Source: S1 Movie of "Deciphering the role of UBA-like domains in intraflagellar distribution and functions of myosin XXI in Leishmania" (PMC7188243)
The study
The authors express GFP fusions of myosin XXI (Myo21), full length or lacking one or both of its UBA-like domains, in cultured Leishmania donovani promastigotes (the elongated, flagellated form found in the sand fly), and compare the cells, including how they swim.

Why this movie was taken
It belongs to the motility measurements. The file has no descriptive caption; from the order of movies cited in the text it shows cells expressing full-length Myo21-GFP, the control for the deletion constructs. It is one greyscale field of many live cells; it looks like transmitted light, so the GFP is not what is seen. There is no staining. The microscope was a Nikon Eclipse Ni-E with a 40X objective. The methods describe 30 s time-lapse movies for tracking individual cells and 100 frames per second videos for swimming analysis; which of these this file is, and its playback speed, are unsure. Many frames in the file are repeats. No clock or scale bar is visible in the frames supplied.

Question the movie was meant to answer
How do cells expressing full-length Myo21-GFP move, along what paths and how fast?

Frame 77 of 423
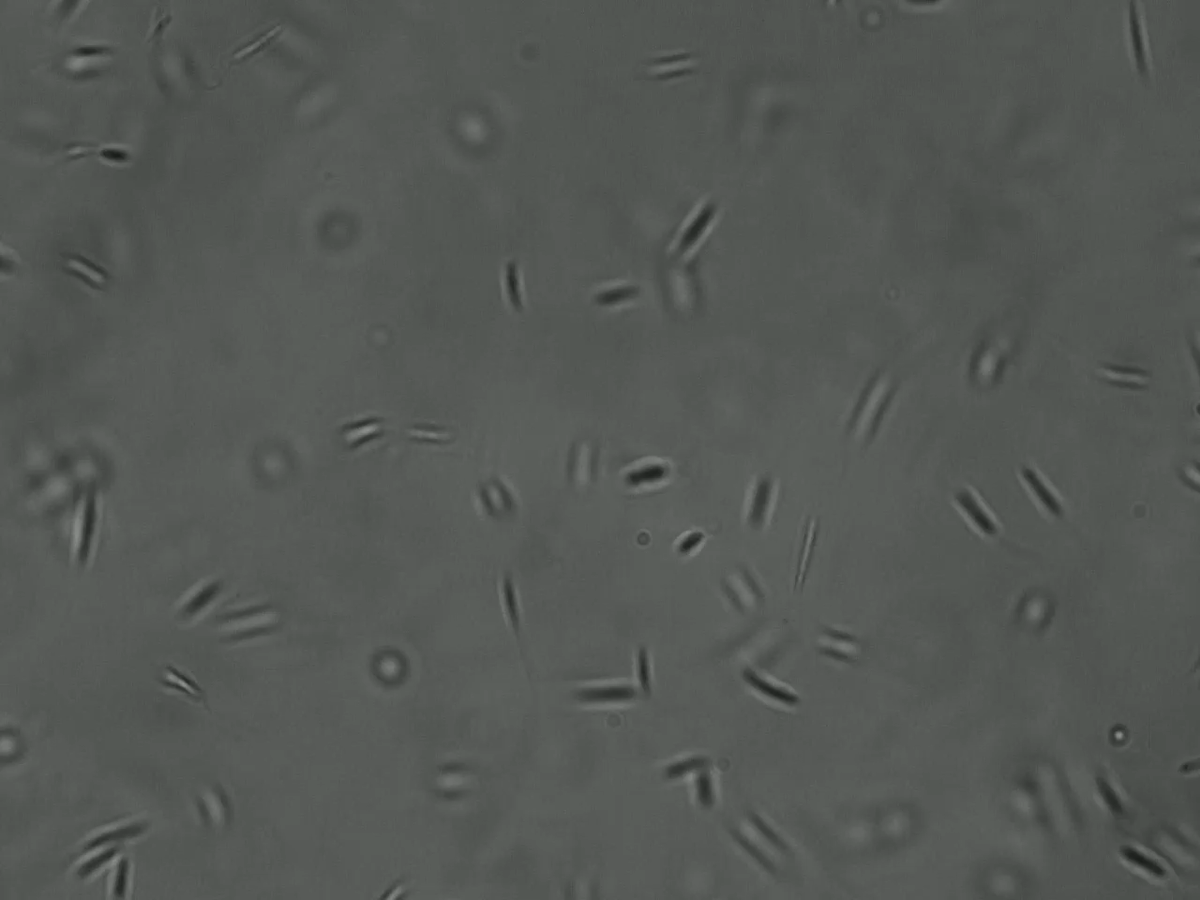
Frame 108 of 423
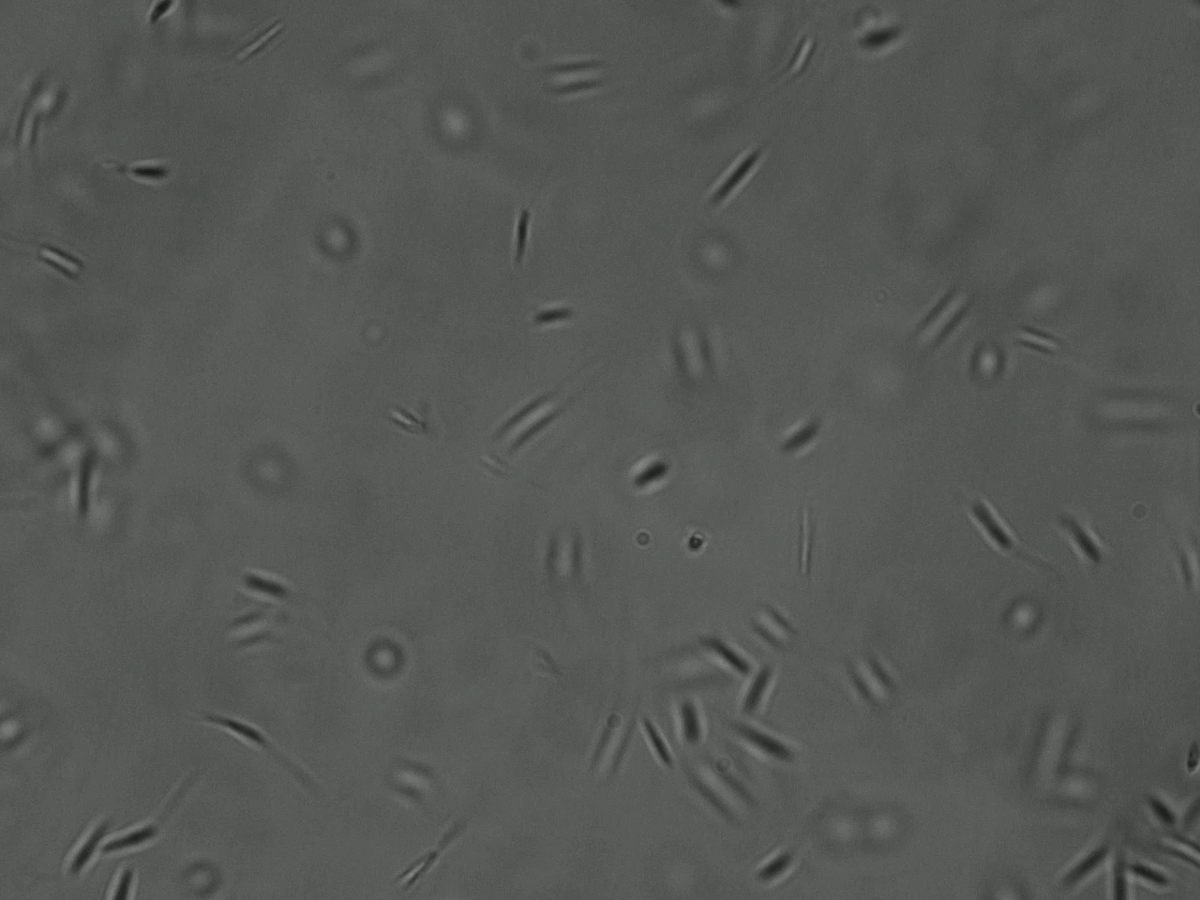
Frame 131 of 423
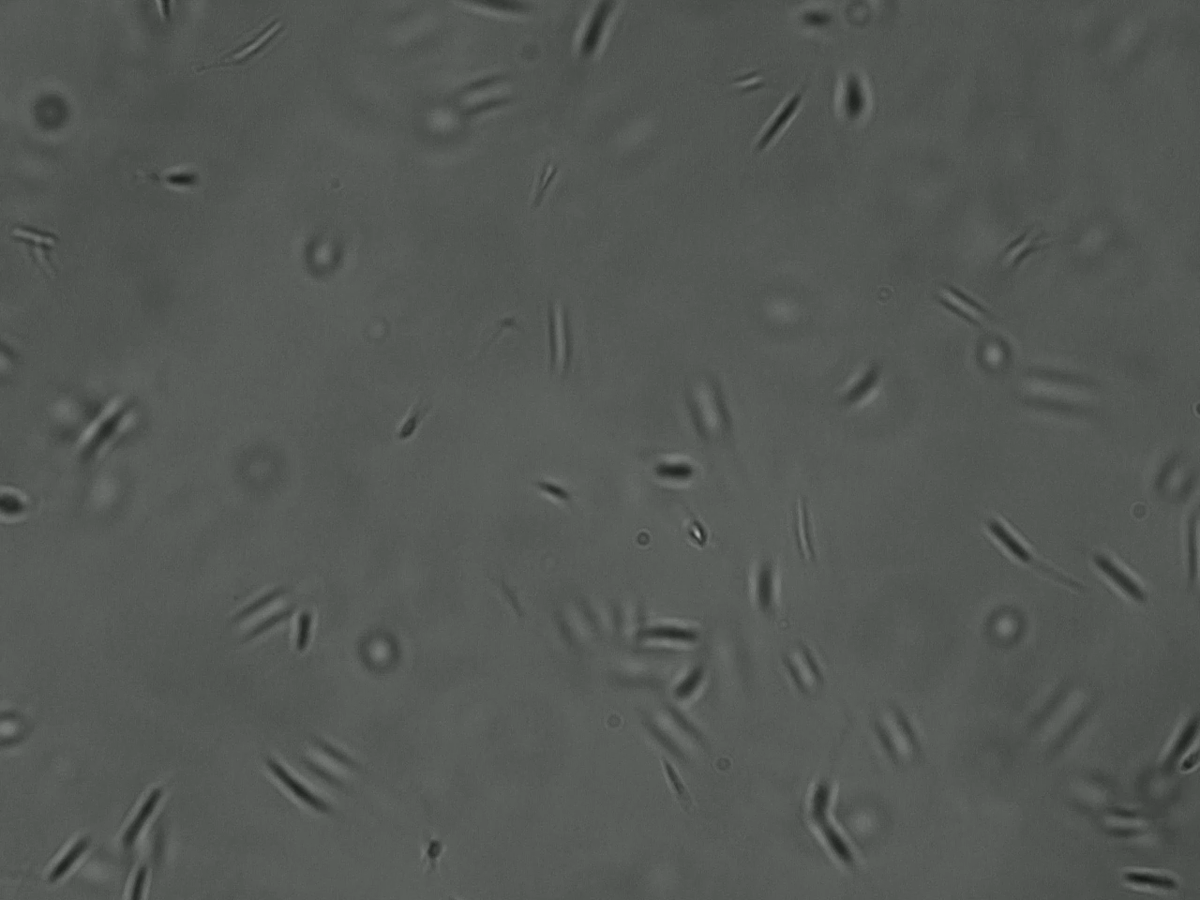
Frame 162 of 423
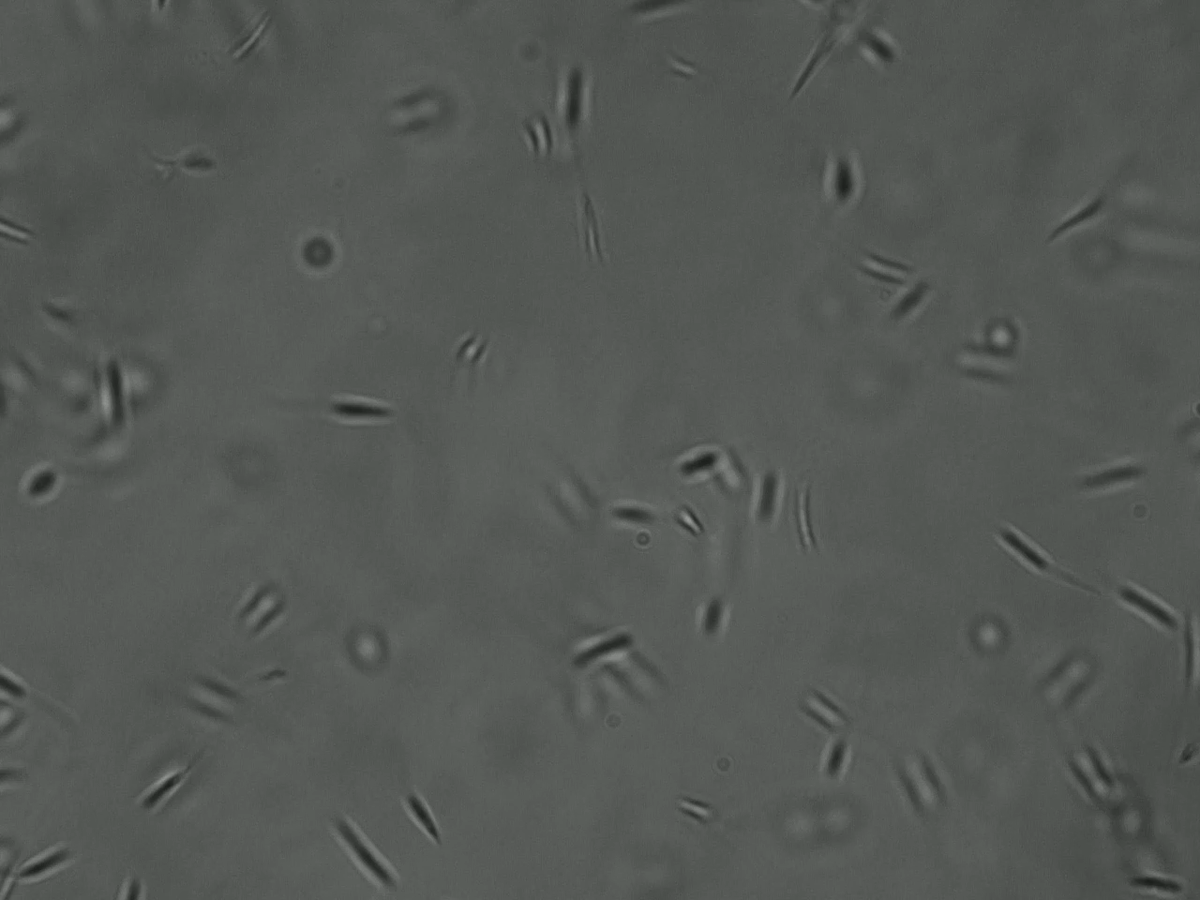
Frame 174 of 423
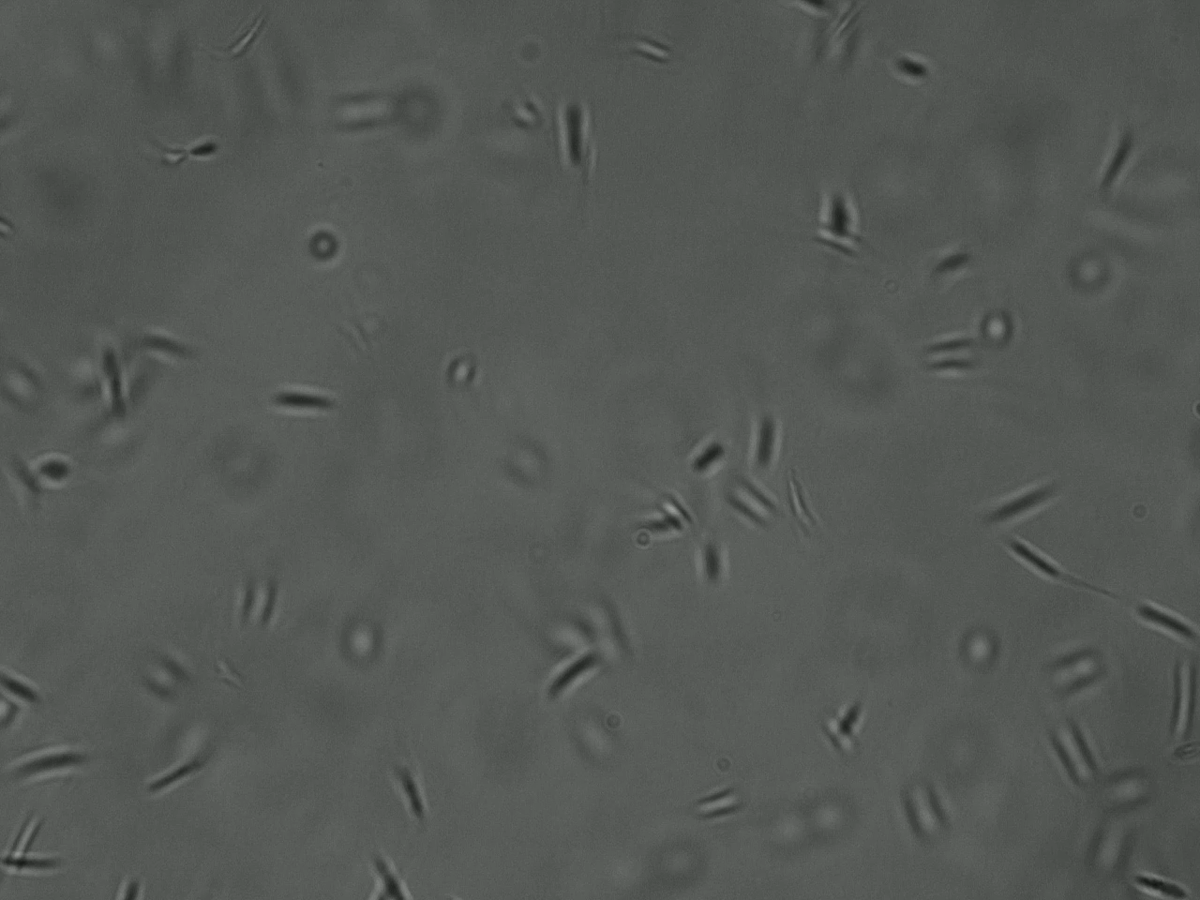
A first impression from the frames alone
The joined pair moves first toward one end, then the other, then back, and the reversal matches a change in the paler body's posture. Seen: followed between sheets, the pair travels mainly toward its dark end from about frame 77 to 193. It then shifts upward and backs toward its pale end by about 249-277, and from about 282 to 422 moves toward the dark end again. The backward phase is when the paler body looks most like a level rod (about 193-277). In most forward stretches it looks like an opening fork. The joint persists through two crossings by other swimmers. Inference: two cells held posterior to posterior, each with its own flagellum, could alternate in dominance, with the partner lying level winning briefly. The dark contrast at one end and the bright, spreading edges at the other also fit one tilted axis straddling the focal plane. Known: about 10% of cultured L. mexicana stay linked at the posterior (cited in the notes). A switching tug-of-war goes beyond the notes, which only say that travel is small and reverses. One dividing cell with two anterior flagella remains possible, as the fork sometimes looks like two curved filaments (for example frame 97).

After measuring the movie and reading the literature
Two tail-joined parasites shuffle forward, back, then forward
An object that looks like two Leishmania cells joined end to end moved one way, backed up once by about half a cell length while other swimmers passed, and then moved on; the back-up is real, but its cause is untested and the suggested link to the paler cell's posture was not confirmed.

Two limits come first. The proposed match between travel direction and the pale body's posture failed its test, and the proposed cause cannot be tested because flagellar beats are not resolved in these images.

Leishmania promastigotes pull themselves along by a flagellum at the front. Late in division, daughters can remain joined by their rear tips. Such a pair has an engine at each end pulling outward. The reader proposed that one pair alternates in direction as the engines take turns.

The movement is real. After removing repeated frames, I followed the joint and dark body through 33 images. The object travels toward its dark end, retreats about 29 px between frames 205 and 281, and goes forward again. Six of 7 steps in the retreat are negative and 24 of 25 others are positive. Marking error contributes about 4 px. Seven of 9 neighbours moved the other way in x; the nearest slow object moved slightly the same way, and allowing for drift like that still leaves about 21 px. In 24 other long tracks the largest retreat is 13 px, though that automatic linker lost this pair near the crossing, so it is only a guide.

It is probably a pair. A waist persists, thin lines leave both outer ends, and the joint appears to bend. S4 Movie holds a clear end-joined pair whose halves change contrast separately as it tilts. The main objection is size: the object is 56-86 px long in projection against a median 56 px for one dark body. A single tilted cell spanning the focal plane remains possible, at about 25%.

The cause is open. The pale rod is bright and long during the retreat, but across the track this does not exceed a circular-shift null, and brightness has no relation to speed outside that one episode. Its look depends on tilt and focus. Two other swimmers pass the pair in the same images, one moving the way the pair retreats. A push or their flow could explain it, although a later crossing caused no retreat. Beat switching in the leading cell could too. The S4 pair moved toward one end in 29 of 29 steps, by eye-estimated positions, so 1 of 2 pairs reversed, once.

The source paper reports swimming rates from these movies and no joined pairs in what I read or in Figs 5, 8 and S6. Posterior-joined daughters are known; the nearest opened paper is PMC4159584. What is left as new is one axial track with one retreat of undetermined cause. Fast films of several isolated pairs would decide it.

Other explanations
1. One tilted cell crossing focus, dark on one side and bright on the other, with its flagellum giving the fork: about 25%. For: short total length; both halves widen away from the joint. Against: lines at both outer ends, bending joint; dark and pale lengths do not trade off (rho -0.02), a weak test with hand-marked lengths. 
2. One dividing cell with two flagella at one end: about 5%. For: two curved arms at the pale end (335-421). Against: a line also at the dark end. 
3. Passing swimmers cause the retreat: they pass in the same images, one moving the same way. Against: another crossing at about 357-379 gave no retreat (step averages about +13, +4, 0), 1 of 2 crossings. 
4. Bulk drift: 7 of 9 neighbours moved the other way in x; the nearest slow object moved slightly the same way but too little. 
5. Repeated-frame or codec artefact: excluded by using distinct images. 
6. Beat switching in the leading cell alone, known for single Leishmania flagella: cannot be separated from a tug-of-war.

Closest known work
Nearest opened: PMC4159584 (passages). T. brucei daughters joined by a cytoplasmic bridge before abscission, posterior-to-posterior typical in bloodstream forms, filmed live by DIC. Same: end-joined late-division pair. Differs: species; the passages read do not track direction of travel.
PMC11449296 (passages): in L. mexicana 4-6% of post-G2 cells furrow internally while still joined at posterior tips. Same: posterior joining in Leishmania. Differs: flow imaging, no swimming.
PMC10927142 (passages): L. mexicana furrow runs anterior to posterior and flagella twist apart. I did not find the reader's '10% stay linked' figure in these passages.
PMC7595685 (passages): a single Leishmania flagellum switches beat type and wave direction; an alternative cause of a retreat.
PMC8238501 (passages): run-and-tumble, pauses consistent with beat reversal; single cells.
PMC6615630 (passages): flagellar mutants; nothing on joined pairs in the passages read.
PMC5827112 (abstract only): robot with two opposite tails swims back and forth; physical analogue.
PMC5110981 (abstract only): cAMP and wave reversal in Leishmania.
PMC1459671 (T. brucei motility and cytokinesis) was not available.
Left as new: only the recorded axial track of a probable Leishmania doublet with one retreat.

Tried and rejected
Posture-velocity link: not significant against a circular-shift null, and brightness shows no relation outside the one retreat. Bulk drift as sole cause: rejected. Dark/pale length trade-off for a single tilted cell: none found, but a weak test. Gallery of collinear dark-bright objects mostly gave chance overlaps, so no doublet frequency between lines is reported. Automatic linking of the pair failed near the crossing, so hand marks carry the retreat. Cause test (flagellar beat before the retreat): cannot be run on these images.

